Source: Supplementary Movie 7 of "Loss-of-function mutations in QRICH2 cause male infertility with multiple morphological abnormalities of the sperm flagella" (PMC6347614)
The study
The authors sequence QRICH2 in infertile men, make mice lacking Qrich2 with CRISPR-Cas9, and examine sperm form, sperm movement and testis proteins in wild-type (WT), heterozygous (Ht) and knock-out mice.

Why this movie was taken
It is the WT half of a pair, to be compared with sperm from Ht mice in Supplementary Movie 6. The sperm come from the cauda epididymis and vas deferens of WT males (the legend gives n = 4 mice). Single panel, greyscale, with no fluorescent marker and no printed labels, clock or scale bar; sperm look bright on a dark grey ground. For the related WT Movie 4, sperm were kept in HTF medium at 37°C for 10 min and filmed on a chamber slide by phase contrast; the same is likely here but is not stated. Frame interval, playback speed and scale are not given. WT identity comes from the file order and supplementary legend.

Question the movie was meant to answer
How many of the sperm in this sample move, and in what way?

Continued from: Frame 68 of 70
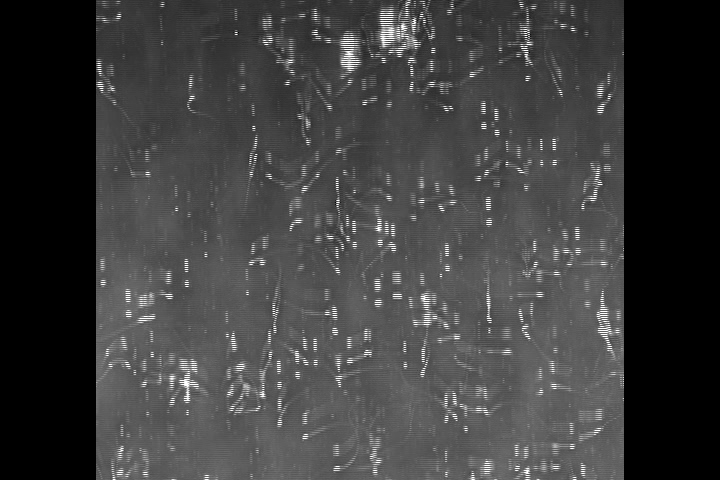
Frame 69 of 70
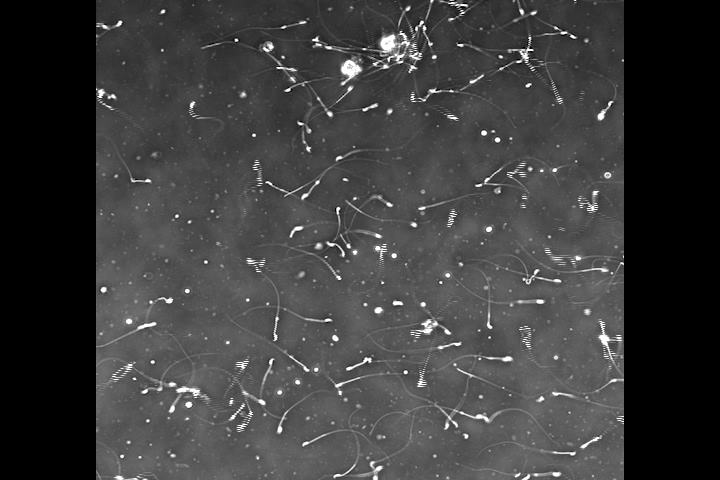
The WT sperm can be scored again, because the chamber has all but stopped and quiet cells and round particles now have single, sharp outlines. The comb-like stripes therefore mark flagellar beating once more, and roughly 25 cells show them, scattered among at least twice as many sharp ones. In several, the head and midpiece are striped while the tail fades into ripples, as expected when dynein-driven bends pass along the flagellum between the two video fields. One frame cannot show which of these cells travel, and it misses slow strokes.

Most of the sharp sperm keep long, complete-looking tails, so their stillness is not explained by a missing flagellum; low activation, death or sticking remain possible. The group beside the round bodies is indeed entangled sperm, and striped parts at its edge show that some still beat.

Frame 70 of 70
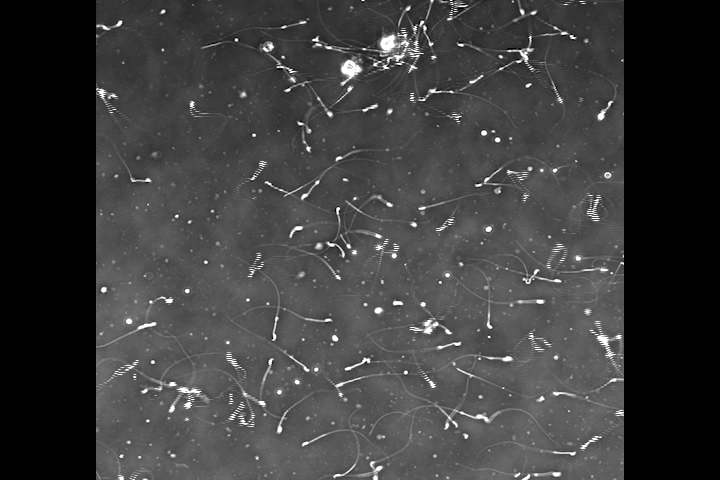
With the chamber still, the active WT sperm re-bend while their quiet neighbours hold position and shape, so these strokes come from the cells' own motors. The same scattered cells flagged at frame 69 are active again in new poses, which supports that rough count. Near the right side, one midpiece that lay sideways arches into a narrow loop, and a lower cell folds from a nearly straight midpiece into a sharp angle. Such deep, rapid re-bending fits dynein sliding that switches sides of the axoneme. Another cell swings its free end sideways beneath the small clump, probably pivoting on a held part.

Travel is harder to show: one sperm below a long straight neighbour tilts and shifts slightly, perhaps head-first, but a single interval cannot separate progress from head swing.

Across the areas sampled, this WT sample combines swimmers, cells beating in place and many complete-looking quiet sperm. Without a scale, clock or cell-by-cell count, the movie supports no exact motile fraction.

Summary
Mouse sperm swim when dynein, using ATP, slides axonemal microtubules and sends alternating bends along the tail. This is known from other work; the movie shows the bends. No clock is given, but the interlaced format and the steps of the chamber move suggest mostly consecutive video frames, probably about 1/30 s each, with a few dropped or repeated. In frames 1–57 the WT population is mixed. Some cells swim head-first past quiet neighbours (frames 10–57), the best-followed one at up to about two midpiece lengths per nine frames; others beat or pivot in place, and many complete-looking cells stay still. One swimmer reaches the central cluster, curls there while beating, leaves by frame 46 and meets another beating cell by frame 55. Quiet cells touched by swimmers shake but do not start beating. From frame 58 to 68 the chamber moves, carrying all cells passively, although some visibly re-bend (frames 61–63, 67–68). In the lull, part of the view is still the original area, and a sperm pivoting beside a round body there is the same one as before the move. By frames 69–70 the chamber is still, and a different area again holds beating and quiet sperm.

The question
The movie answers partly. Many WT sperm beat, and their modes are clear: progressive swimming, pivoting or beating in place, and thrashing within clumps. Frames 19, 28, 37, 46 and 55 show travel best. Frames 69–70 give roughly 25 visibly beating cells among at least twice as many still ones, so beating cells look like a minority there. That is a rough minimum, because slow strokes and hidden clump members are missed. Frame 1 alone cannot be scored, and frames 58–68 cannot show progress. In the Ht pair, Movie 6, far less moves: between successive frames about 12% of the bright, mostly cellular, area changes, against about 43% here in frames 2–56. That agrees with the legend's reduced Ht motility, but it compares one clip with another and measures movement, not the number of motile cells. Without a scale there is no absolute speed.

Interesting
First, many sperm beat without travelling. Sticking or tangling probably limits progress more than motor output does; I am moderately sure, since one cell beat throughout its stay at a cluster and then swam off, and reversible attachment is known in mouse sperm (PMC4354980). Filming the same samples in deeper or non-stick chambers, with gentle dispersal, would test this.

Second, some cells form deep loops that open and re-form (frames 28–63, 70). Calcium-driven asymmetric beating, as in hyperactivation, could explain them, but a held head or tail could too. Ordinary asymmetric beats also make mouse sperm circle or spin when they cannot roll over (PMC4354980); my confidence in calcium is low. High-speed tracking of free cells with calcium imaging, with and without CatSper function, would separate these.

Third, one quiet cell stays sharply angled (frames 60–63), about a midpiece length behind its head. In other mouse sperm, osmotic swelling produces hairpin or V-shaped bends at the midpiece–principal piece boundary, and in one mutant these went with retained droplets (PMC5095606). Here the link is a guess, since no droplet can be resolved at the bend. Higher magnification, changed osmolarity, demembranation and viability dye would test it.

